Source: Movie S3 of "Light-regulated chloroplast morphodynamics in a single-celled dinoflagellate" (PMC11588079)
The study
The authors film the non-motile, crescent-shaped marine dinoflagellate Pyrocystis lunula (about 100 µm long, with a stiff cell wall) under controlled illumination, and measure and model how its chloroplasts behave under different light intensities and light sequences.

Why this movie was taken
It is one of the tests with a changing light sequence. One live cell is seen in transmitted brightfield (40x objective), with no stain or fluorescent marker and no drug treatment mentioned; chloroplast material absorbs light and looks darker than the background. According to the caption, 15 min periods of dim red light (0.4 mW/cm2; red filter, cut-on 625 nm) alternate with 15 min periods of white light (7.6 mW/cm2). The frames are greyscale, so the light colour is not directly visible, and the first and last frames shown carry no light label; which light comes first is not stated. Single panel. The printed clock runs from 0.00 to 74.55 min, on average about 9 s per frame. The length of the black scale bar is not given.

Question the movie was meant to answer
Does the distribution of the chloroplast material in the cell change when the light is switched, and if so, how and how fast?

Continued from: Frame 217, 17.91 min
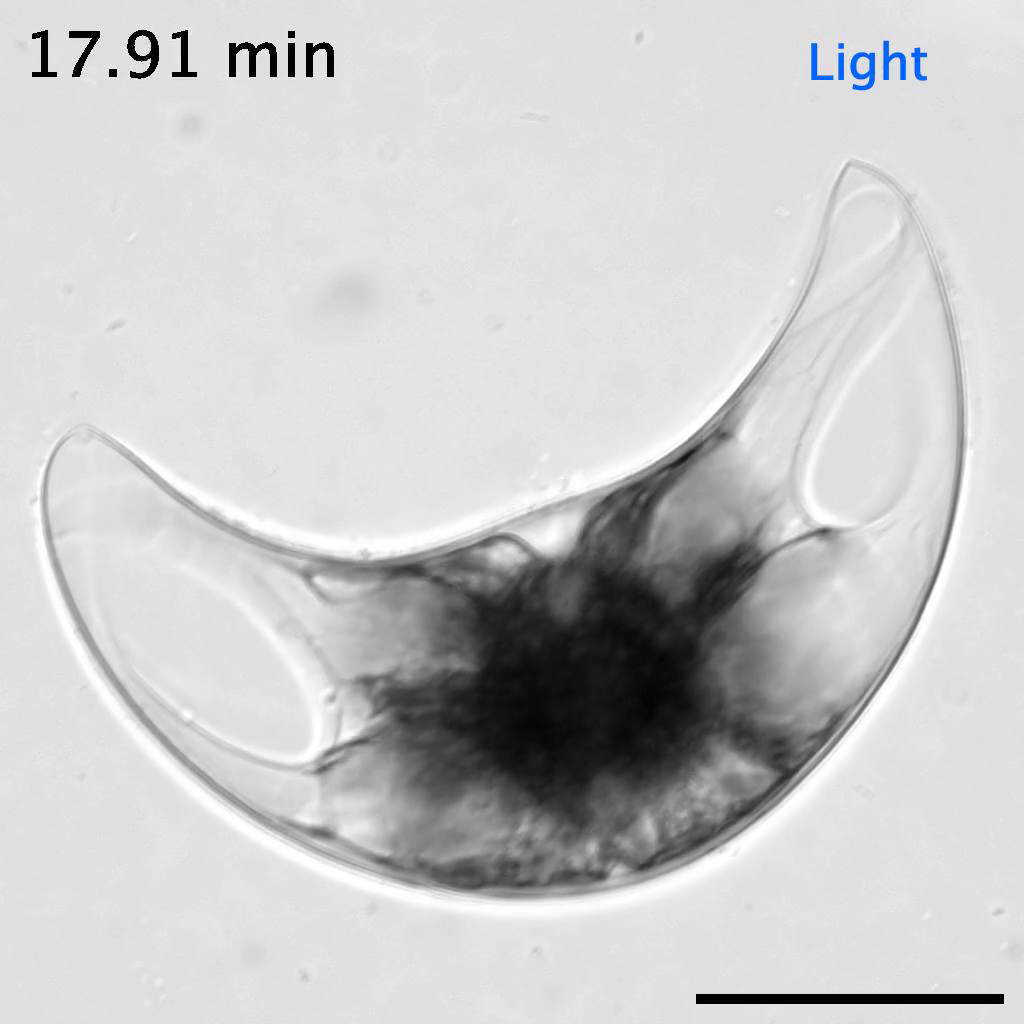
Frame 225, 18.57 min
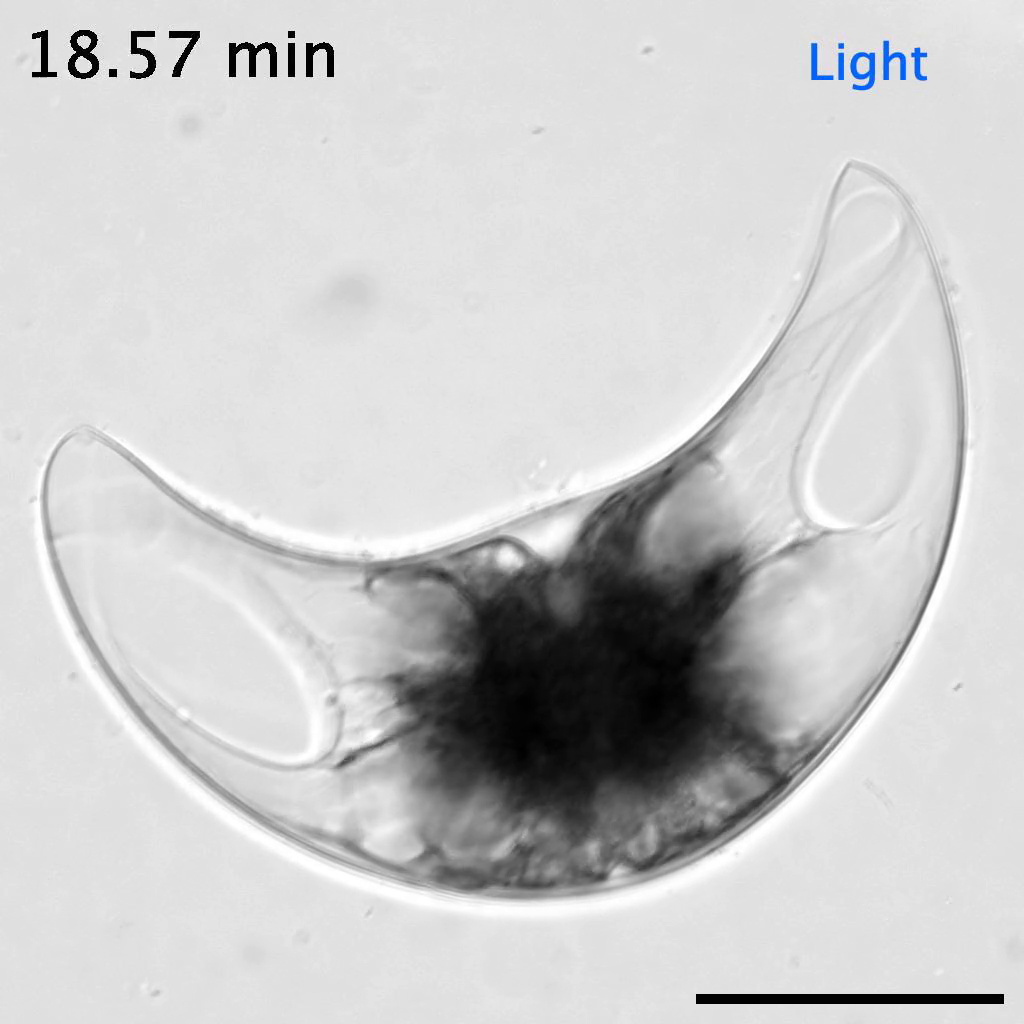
The cell is still drawing chloroplasts inward, and the arms feeding the central mass are now being absorbed into it. The thick bundle toward the narrower horn shortens into the body of the star and leaves a thin curved thread to the clear space, while the gaps between neighbouring arms fill in, so the mass becomes broader and more compact.

The broader horn now clears most visibly. Its absorbing edge along the concave wall retreats at roughly 0.2 µm per second if the cell is about 100 µm long, with no clear slowing, and ends in a small hook at the edge of a rounded compartment. A pale mesh remains where its strands were dark, strengthening the idea that plastids leave while a cytoplasmic framework stays. Along the convex wall the layer opens into clear, bubble-like gaps separated by thin strands; these are probably vacuolar spaces uncovered as plastids leave, though still-mottled material there shows that this route is emptying later.

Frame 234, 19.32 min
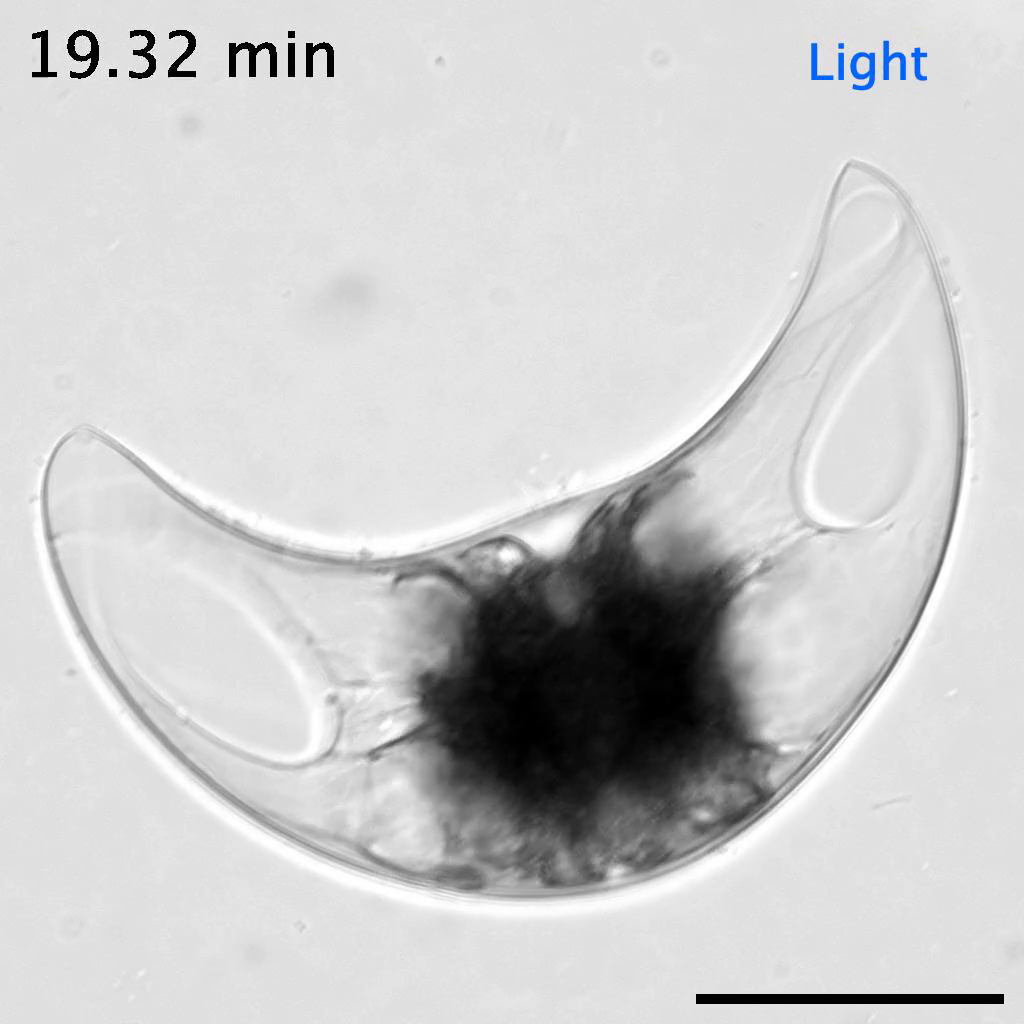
The cell is still gathering its chloroplasts, but its routes are no longer in step. Along the concave wall the retreat slows: both absorbing edges, the hook toward the broader horn and the arm toward the narrower one, move inward at only about 0.1 µm per second if the cell is about 100 µm long. The convex layer behaves differently at its two ends. Toward the narrower horn its edge speeds up to nearly 0.2 µm per second, while toward the broader horn it slows like the concave routes; between them, clear spaces crossed by thin threads enclose a shrinking mottled zone beneath the mass, which still has to empty. The slowing routes are perhaps running out of plastids, or meeting resistance from crowding at the centre.

The mass barely widens, yet its flanks become darker and steeper as the haze across neighbouring compartments is drawn in, so arrivals are again mainly packing together, which should deepen self-shading. A small pale patch near its concave side persists amid this crowding; an organelle, possibly the nucleus, may be excluding plastids there, but brightfield cannot identify it.

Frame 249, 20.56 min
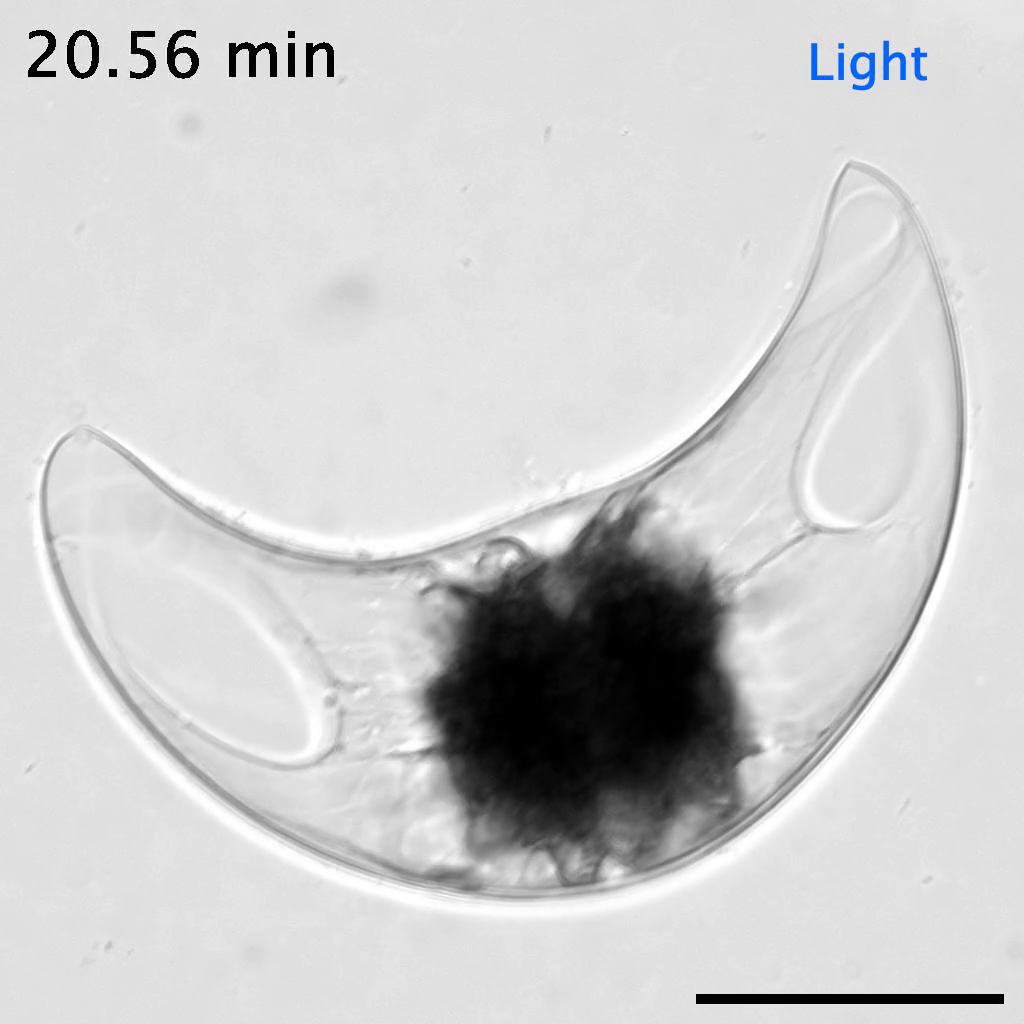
The cell is finishing its inward sweep: the late convex route now empties into the central mass while the earlier routes nearly stall. Mottled material beneath the mass darkens and merges with it, so the mass extends toward the convex wall and turns from a star into a compact block. It hardly widens toward the horns, where the remaining haze clears and its flanks become sharp. A few strands and a small dark loop still tether it to the convex wall, probably cytoplasmic bridges carrying the last plastids.

Along the concave wall both arms creep inward at roughly 0.05 µm per second if the cell is about 100 µm long, about half their previous speed. Five and a half minutes after the light switch, the response is therefore decelerating, probably because few plastids remain outside and the centre is crowded, though weakening of the driving signal is possible. The pale patch near the concave side persists, and the clear spaces and thin threads in the horns stay in place, so the cell keeps routes that could serve for later re-spreading.

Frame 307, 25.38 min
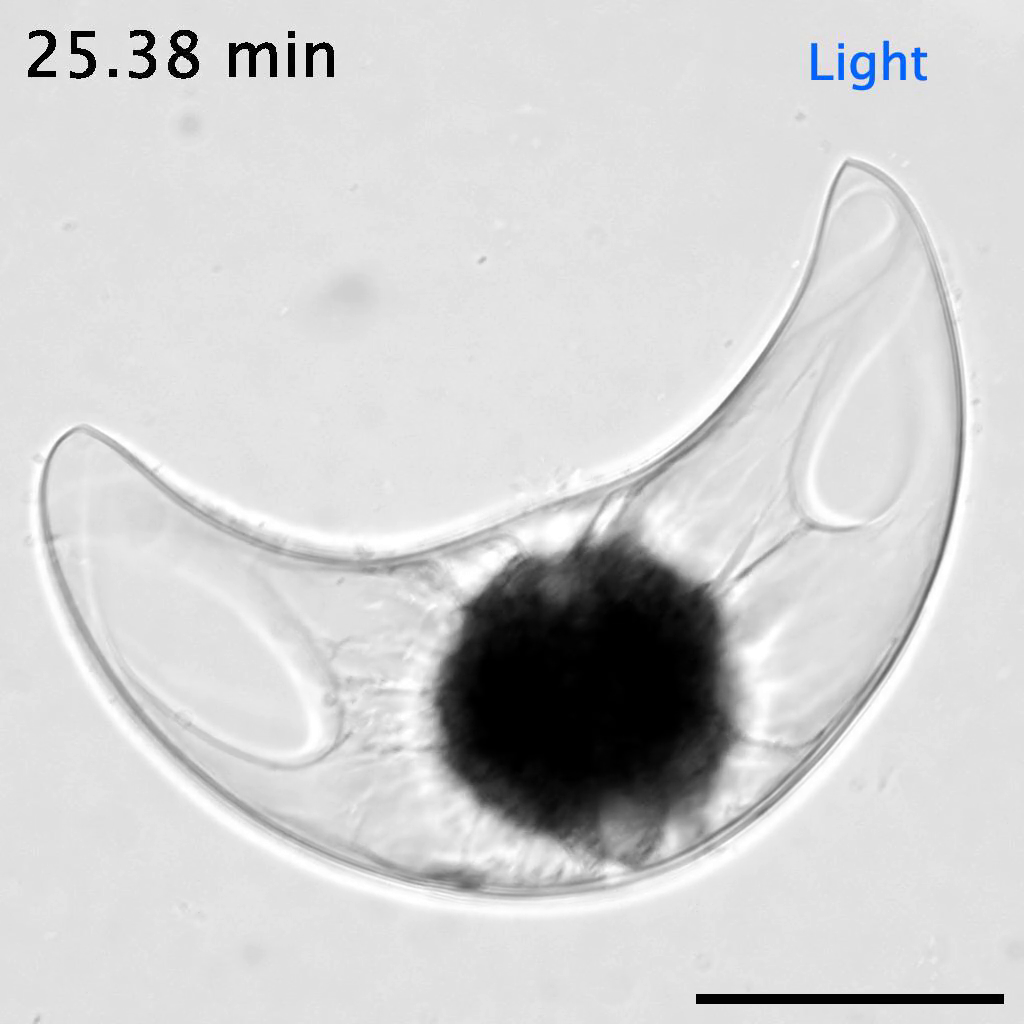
The cell has completed most of its gathering and is now compacting its chloroplasts into a smooth, nearly round ball. Over the first two to three minutes of this interval, the projections toward the horns and concave wall shorten into the mass and the loop on the convex side is drawn in; after that, the outline changes only slightly. Roughly eight to nine minutes of white light therefore bring the distribution close to a plateau, with little pigment left outside apart from a small dark patch on the convex wall. Packing like this should maximise self-shading.

Thin, straight strands now radiate from the ball to the wall and clear spaces, consistent with cytoplasmic tethers under tension. Rounding would fit inward pull from all sides, perhaps by a contractile cytoskeletal network, although crowding alone could contribute. Paler regions persist near both the concave and convex sides of the tightly packed ball: probably something there, perhaps an organelle, still limits plastid packing.

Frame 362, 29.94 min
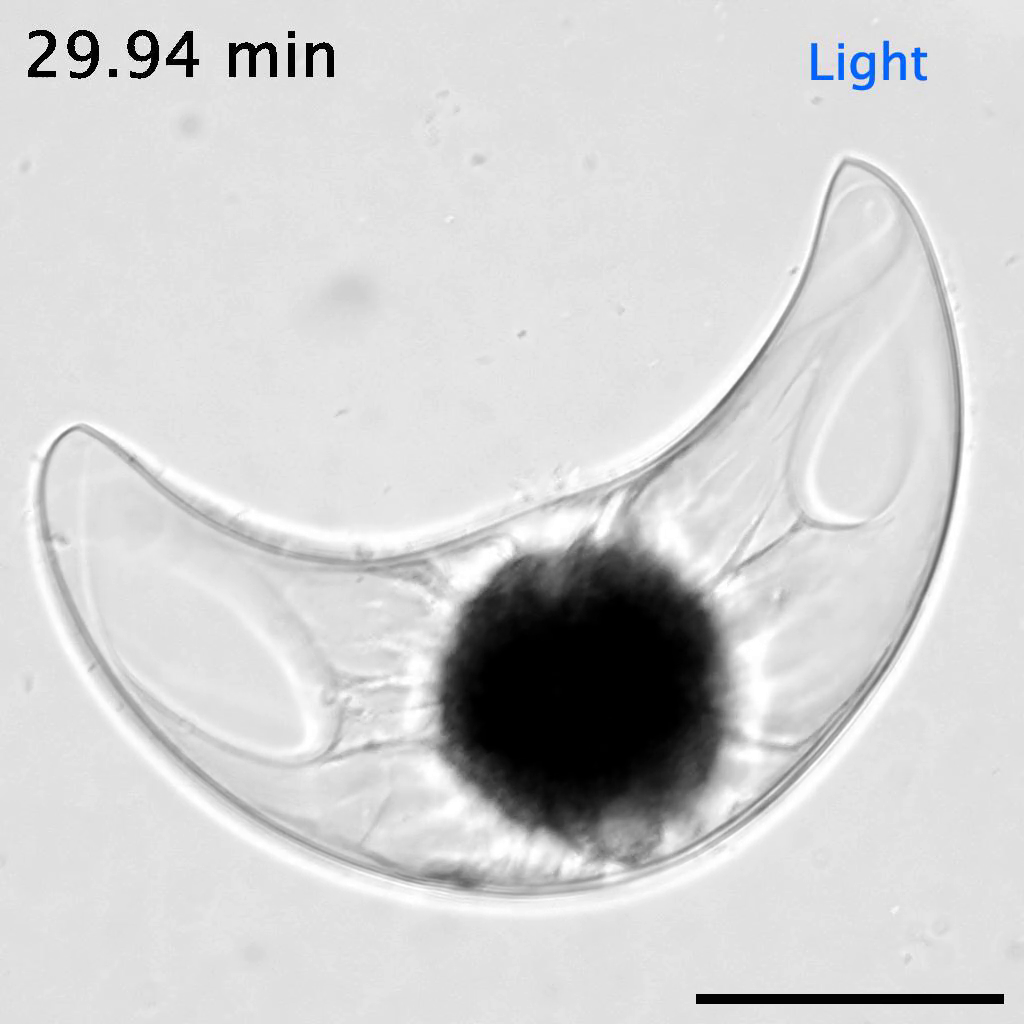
The cell now holds its chloroplasts in the compact ball, so the response to white light is close to a plateau that lasts to the end of this fifteen-minute period. The share of pigment left outside no longer falls, but the ball still tightens slowly, losing about 5–6% of its projected area, and the small dark patch on the convex wall is not collected. Packing has probably nearly reached a limit set by crowding, or by a balance between inward pull and resistance, while the light signal persists.

The cytoplasm around it keeps remodelling. Several fine strands toward the broader horn give way to fewer, clearer ones, including one running from the ball to the clear space, perhaps because neighbouring threads fuse under tension. The clear spaces and main tethers stay in place. The paler region on the convex side persists as a rounded body bulging from the ball, which favours a discrete structure that excludes plastids, though its identity remains unknown. With the switch to red apparently imminent, this plateau is the baseline for timing any re-spreading.

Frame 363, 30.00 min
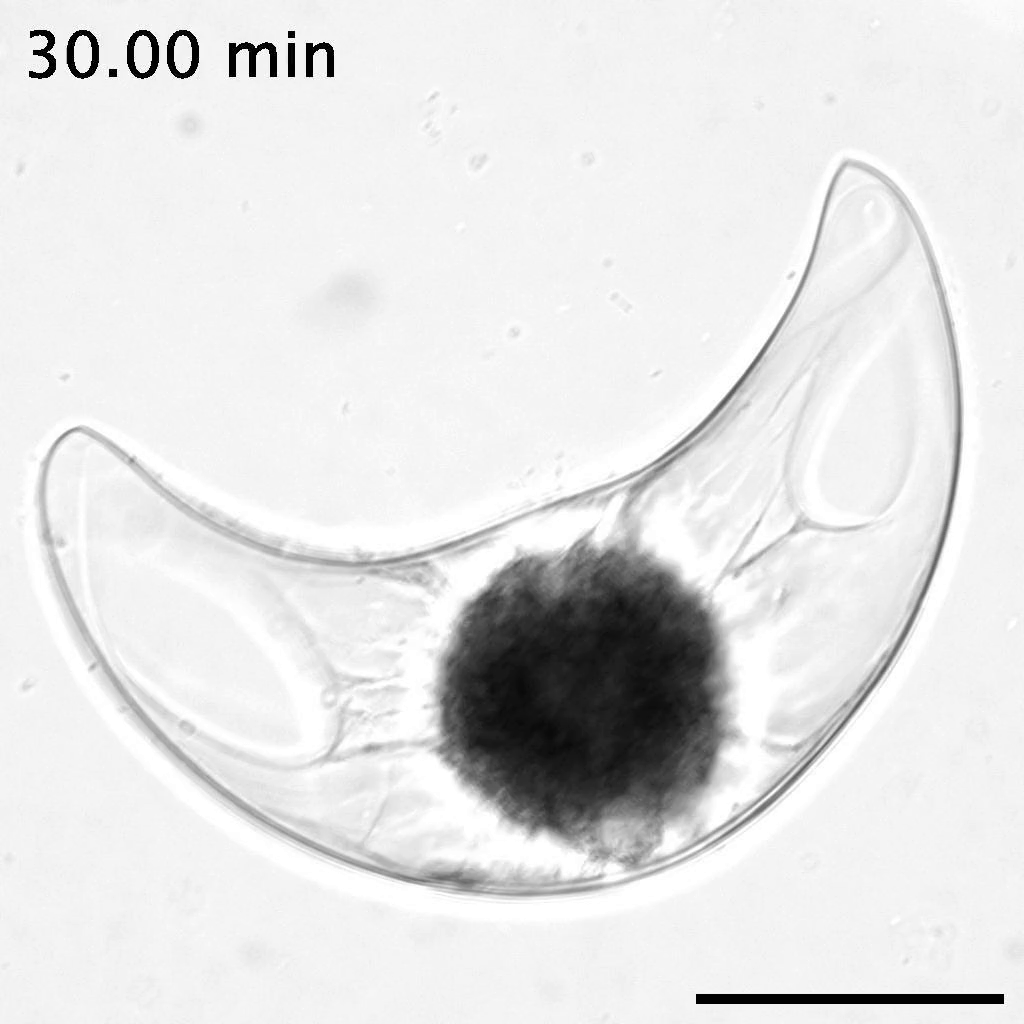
The cell has probably just returned to dim red light, since the "Light" label disappears, which supports reading the first, unlabelled period as red. Its chloroplasts have not had time to respond: within these few seconds the ball keeps its outline, the rounded body on the convex side stays put, and the tethers hold their main layout. The ball's sudden loss of absorbance mirrors the darkening at 15 min, so it reports the changed illumination rather than plastids leaving. Red light beyond 625 nm largely escapes the blue-green absorption of peridinin and chlorophyll, so more of it probably passes through the stack.

That transmission now reveals fine mottling across the ball, consistent with many closely packed plastids. The contrast with the starting arrangement, with its broad dark strands and peripheral layer, can also now be made under apparently matched light, confirming that pigment really moved. Re-spreading, if it comes, should be timed from here, by the outward movement of plastids.

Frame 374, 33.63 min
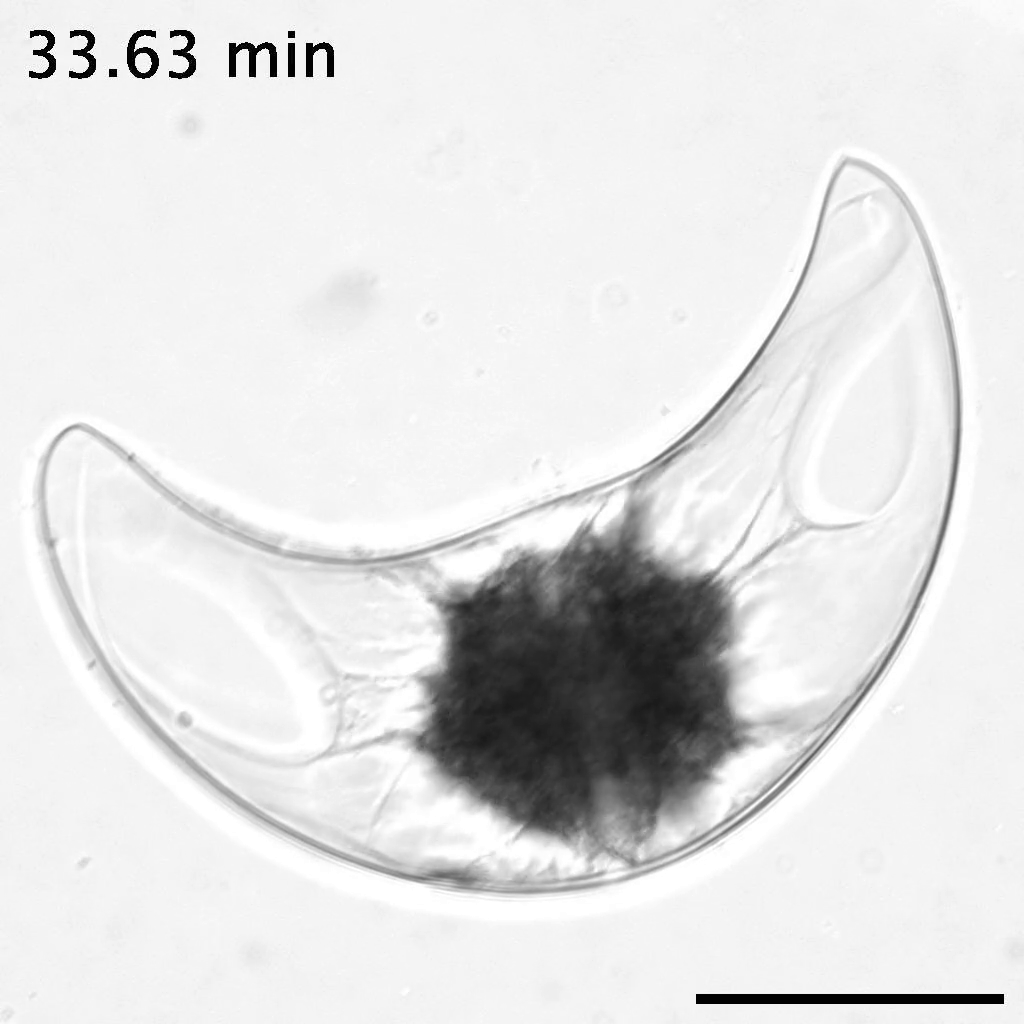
The cell has begun sending its chloroplasts outward again, so the gathering is starting to reverse under the presumed dim red light. Unpacking starts almost at once: within the first 20–40 seconds the ball's centre begins to pale, and it loses about a fifth of its absorbance by the end of the interval, while the surroundings stay equally bright. The outline lags behind, growing by less than 4% in the first minute and a quarter. Pigment then pushes out where strands join it, and by 33.63 min the ball covers about a tenth more area and has become a short-armed star with points toward both horns and a darkened strand to the concave wall. This supports the idea that the persistent tethers serve as return tracks, with plastids probably moving along them by cytoskeletal transport; relaxation of an inward-pulling network would fit the prompt, even loosening.

The points advance at only about 0.02 µm per second if the cell is about 100 µm long, roughly a tenth of the early inward speed. After a similar time in white light the horns had largely cleared, whereas now they remain empty: spreading begins just as promptly as gathering did but runs far more slowly.

